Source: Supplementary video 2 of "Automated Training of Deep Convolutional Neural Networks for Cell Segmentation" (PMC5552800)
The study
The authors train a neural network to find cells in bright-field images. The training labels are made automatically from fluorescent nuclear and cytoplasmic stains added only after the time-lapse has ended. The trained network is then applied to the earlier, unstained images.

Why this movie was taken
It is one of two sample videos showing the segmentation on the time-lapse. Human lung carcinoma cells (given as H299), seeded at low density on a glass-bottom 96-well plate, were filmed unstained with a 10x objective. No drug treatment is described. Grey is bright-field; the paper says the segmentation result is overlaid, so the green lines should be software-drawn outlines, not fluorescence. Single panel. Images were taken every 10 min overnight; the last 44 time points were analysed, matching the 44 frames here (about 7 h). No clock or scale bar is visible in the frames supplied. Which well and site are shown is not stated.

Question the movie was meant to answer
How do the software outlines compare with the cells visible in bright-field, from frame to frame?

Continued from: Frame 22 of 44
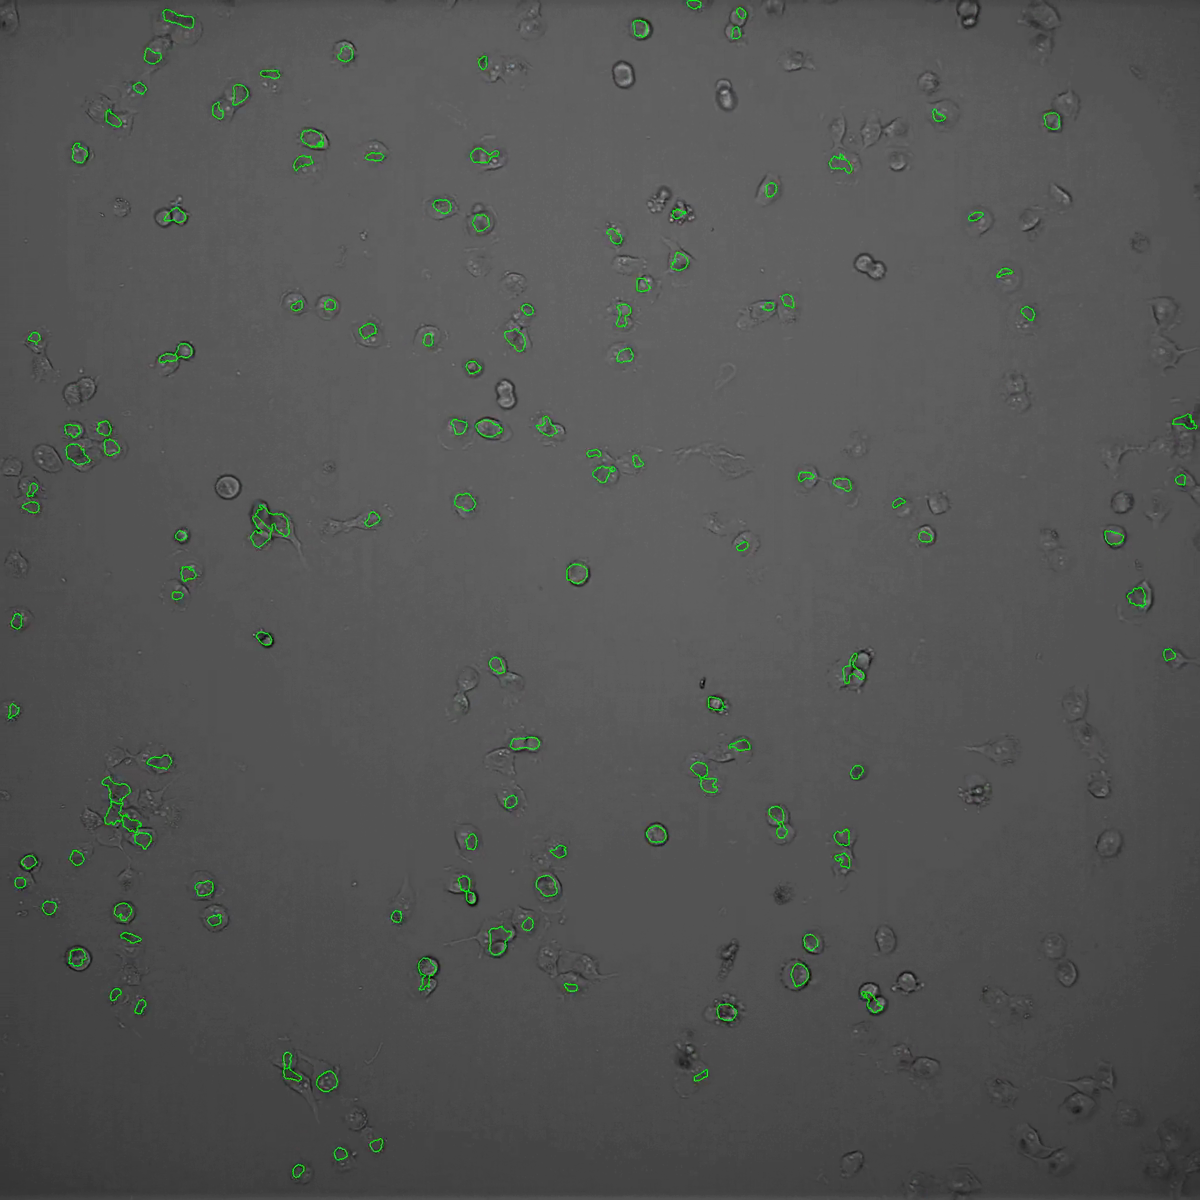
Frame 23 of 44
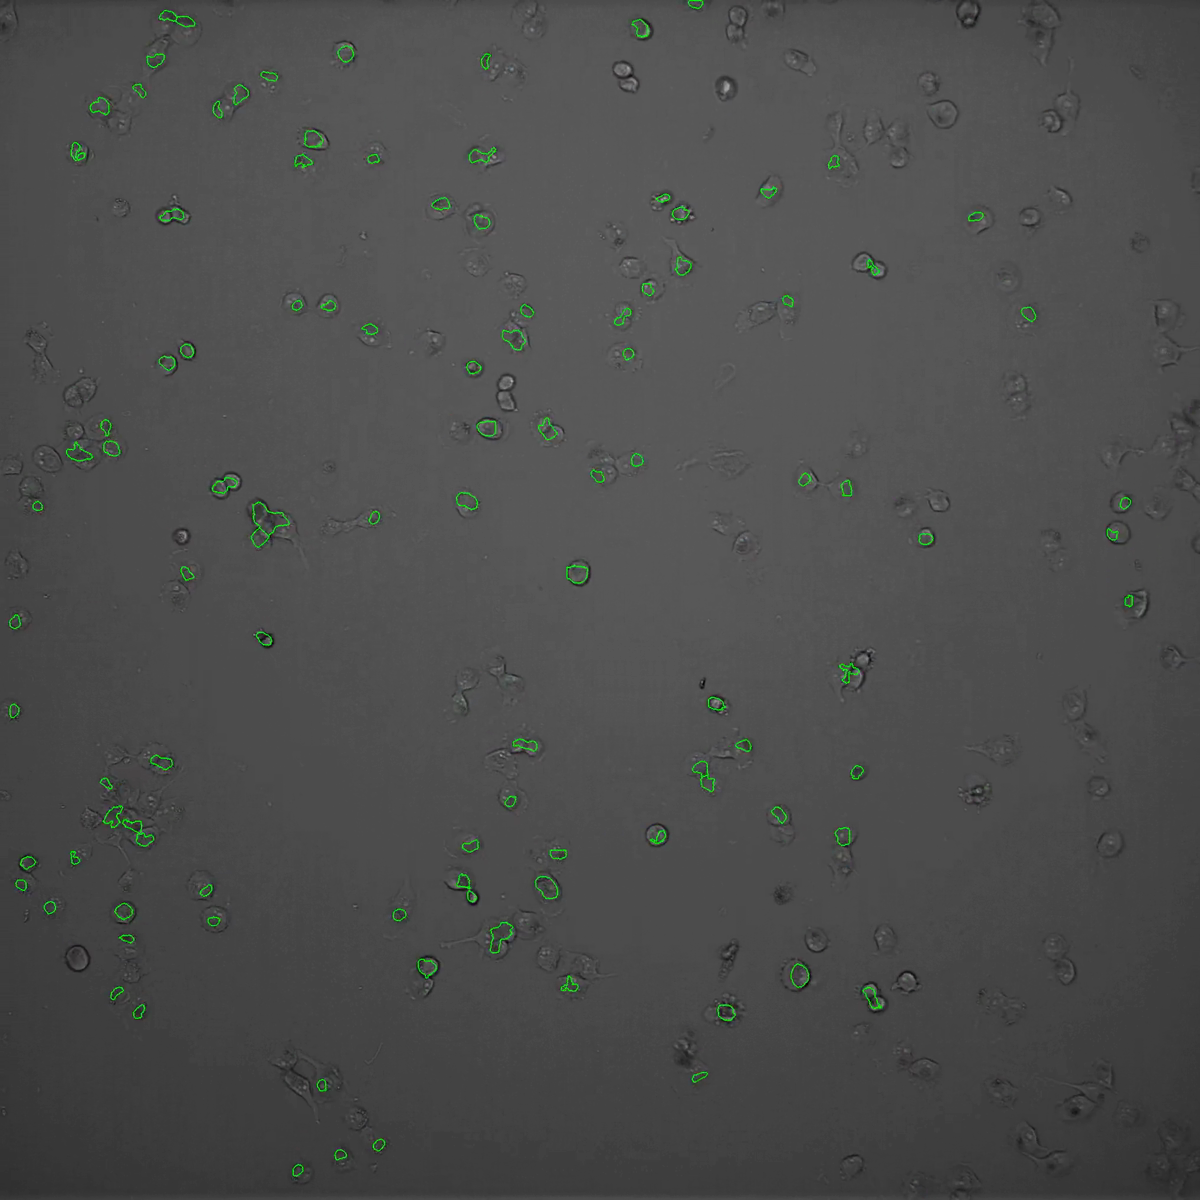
Two more rounded cells divide within this interval. The large sphere beside the dark cluster, left of centre, becomes two small touching bodies, confirming that its rounding was mitotic entry. Because it rounded only between frames 20 and 21, it went from sphere to split in about 20 min. The slightly lengthened cell at upper centre also resolves into two bodies, supporting anaphase stretching a frame ago, but it had been a sphere since frame 16, about 70 min. Neighbouring cells therefore wait very different times before anaphase, as expected if each spindle satisfies its own checkpoint. The sphere near the centre still shows no furrow.

The two cells that were furrowing have gone further. The dumbbell's cleft sharpens, and the lower daughter above centre already looks angular, perhaps starting to regrip the glass. At upper right, a flat cell becomes smooth and dark-rimmed, a candidate for mitotic entry.

Of the knobbly pair near the top centre, the smaller looks more compact, which turning could produce, while the larger keeps its beads; neither clearly recovers.

Segmentation outlines both left-hand daughters but neither body of the upper-centre or stacked pairs.

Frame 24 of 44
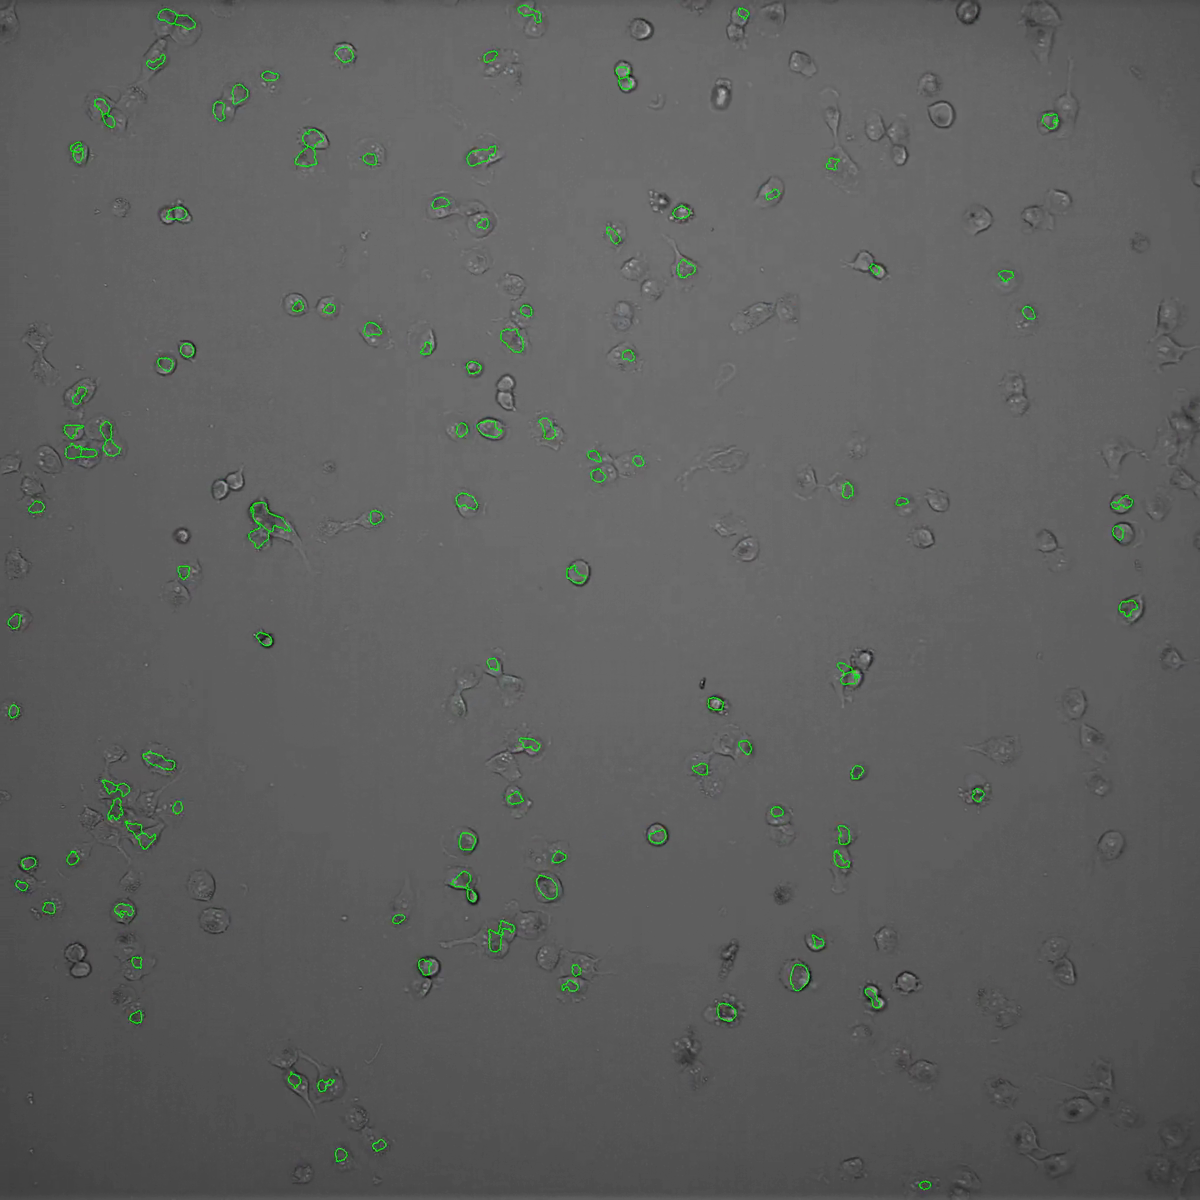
The large smooth cell near the lower-left edge completes its division in this interval: one oval body becomes two small round ones, touching across a sharp cleft. Anaphase and most of ring contraction therefore fit within 10 min. The sphere near the centre stays unsplit, so its mitotic identity remains unproven. Near the top, right of centre, a small bright cell with a pale cap again looks elongated; it has swung between compact and long views for an hour without a furrow, so it is probably loosely attached and rocking rather than dividing.

Recent daughters are already regaining grip. The left-hand pair turns angular, one daughter sending out a short point, and the upper-right dumbbell's upper daughter extends a thin process. This fits falling cortical tension and actin-driven protrusion from new adhesions.

Near the top centre, both knobbly bodies remain beaded, the larger for 60 min now, which keeps apoptosis the likelier reading without proving it.

Segmentation misses the new lower-left pair and drops both left-hand daughters and two intact rounded flat cells nearby, while gaining the upper-centre pair.

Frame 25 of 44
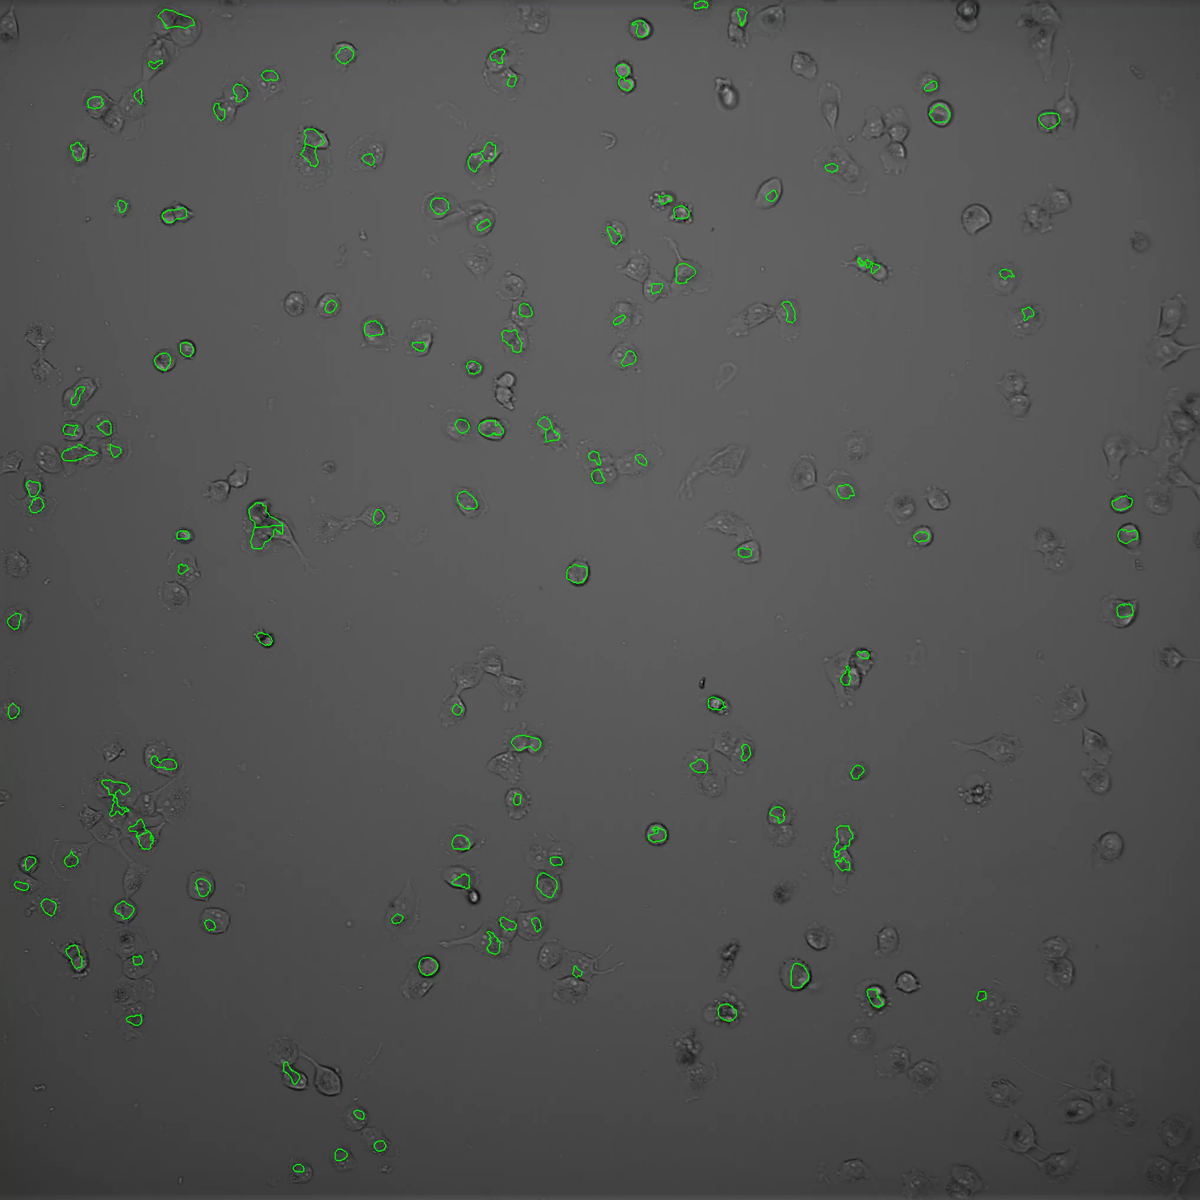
The newest daughters begin regripping the glass within one interval. The lower-left pair, smooth and round 10 min ago, now has a ragged, knobbly margin, probably from blebs and first protrusions as cortical tension falls after cytokinesis. The left-hand daughters are a step further on, angular with short points, and the stacked pair above centre has turned lumpy.

Other cells move the opposite way. At the bottom left, a spread cell draws in its fringe and becomes a smooth teardrop, still linked to its neighbour by a thin strand; at upper right of centre, a tapered cell becomes a sharp-edged oval. Either could be mitotic entry or plain retraction. Farther up and right, the cell that had turned dark-rimmed two frames ago is now a sphere, which strengthens mitotic entry there.

The small bright cell near the top tilts again and shows its cap from the side, as a loosely held body would. The central sphere remains unsplit.

Segmentation now merges the lower-left daughters into one outline, recovers the two intact flat cells nearby and loses the teardrop.

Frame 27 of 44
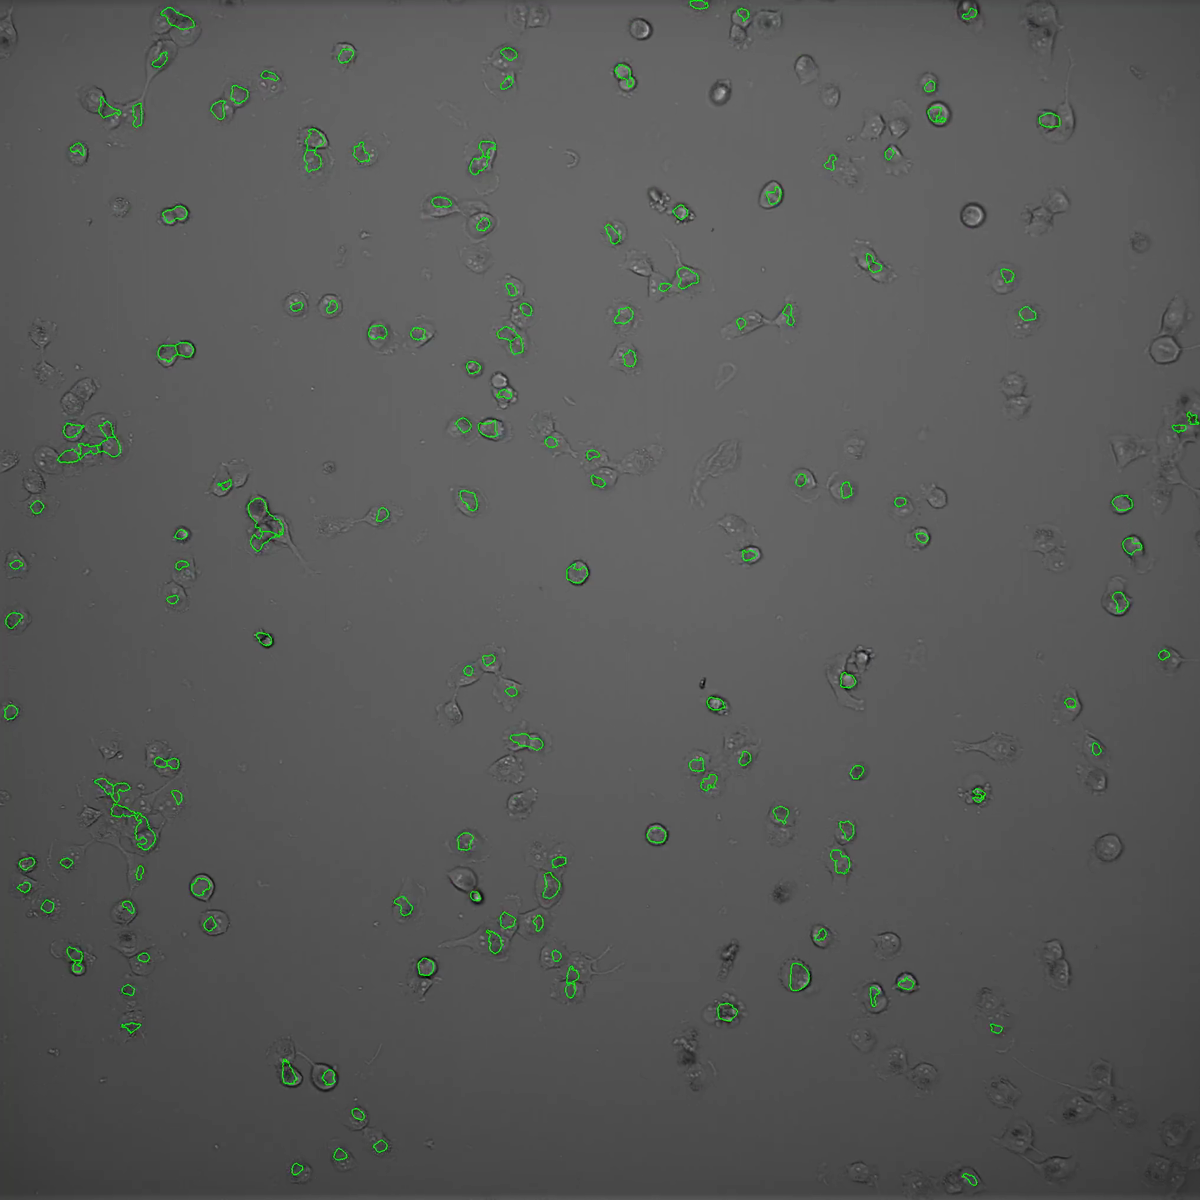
Several cells are giving up their grip on the glass, while no new cytokinesis is clear. At upper right, a cell that was still D-shaped in frame 25 becomes an almost perfect sphere over two frames, joining the one above it that rounded earlier. Near the lower-left edge, a flat cell smooths, then turns into a dark-rimmed sphere only in the last interval. Adhesion release, followed by cortical myosin tension, would explain these. The oval at upper right of centre and the bottom-left teardrop also round further; the teardrop keeps its strand, possibly a retraction fibre. A pointed cell at the right edge becomes compact within one interval. None has a furrow, and the central sphere remains unsplit.

The left-hand daughters flatten and broaden as they respread.

Segmentation recovers the teardrop but drops the new upper-right sphere after outlining it one frame earlier.

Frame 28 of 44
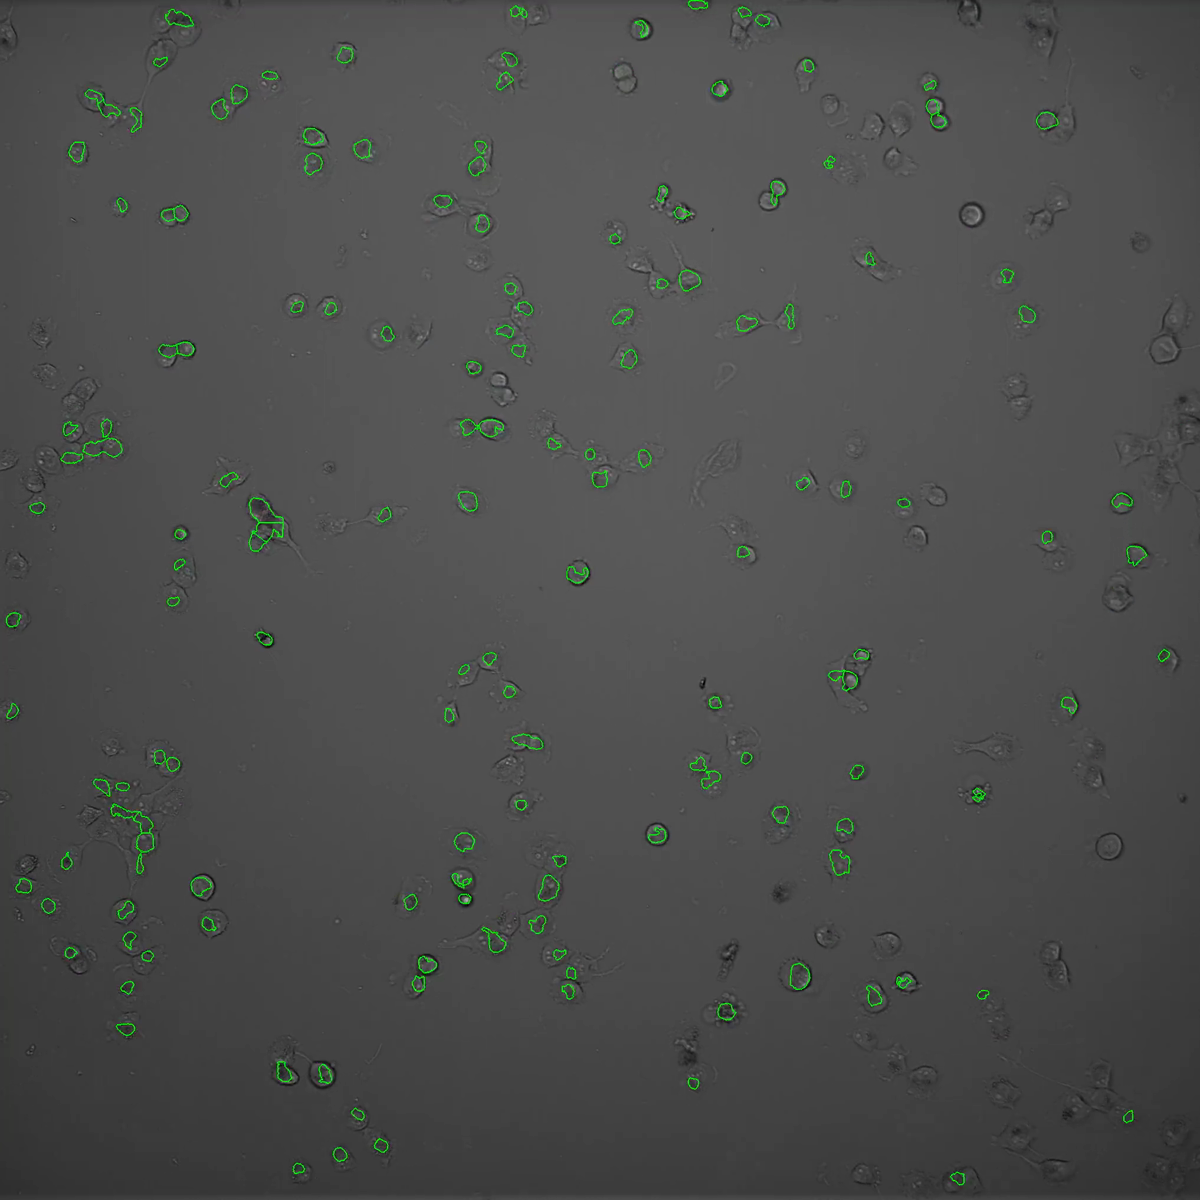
Two rounded cells go through cytokinesis in this interval. The sharp-edged oval at upper right of centre becomes two touching round bodies beside the knobbly cells, so its rounding was mitotic entry rather than retraction. Farther up and right, another rounded cell splits into a stacked pair. In both, anaphase and most of the ring contraction probably fit within 10 min; final abscission cannot be resolved. The nearby upper-right sphere, the central sphere, the lower-left sphere and the bottom-left teardrop all remain unsplit, consistent with longer waits before anaphase or, for some, simple detachment.

In the lower part of the left half, a pear-shaped cell touching a small dark body draws in its taper and rounds; without a furrow, mitotic entry is only one possibility. Near the lower-left edge, a small dark-rimmed cell flattens against its neighbour, probably rebuilding adhesions.

Segmentation outlines both stacked daughters and divides the dark cluster's merged outline by straight cuts, but still misses the upper-right sphere.

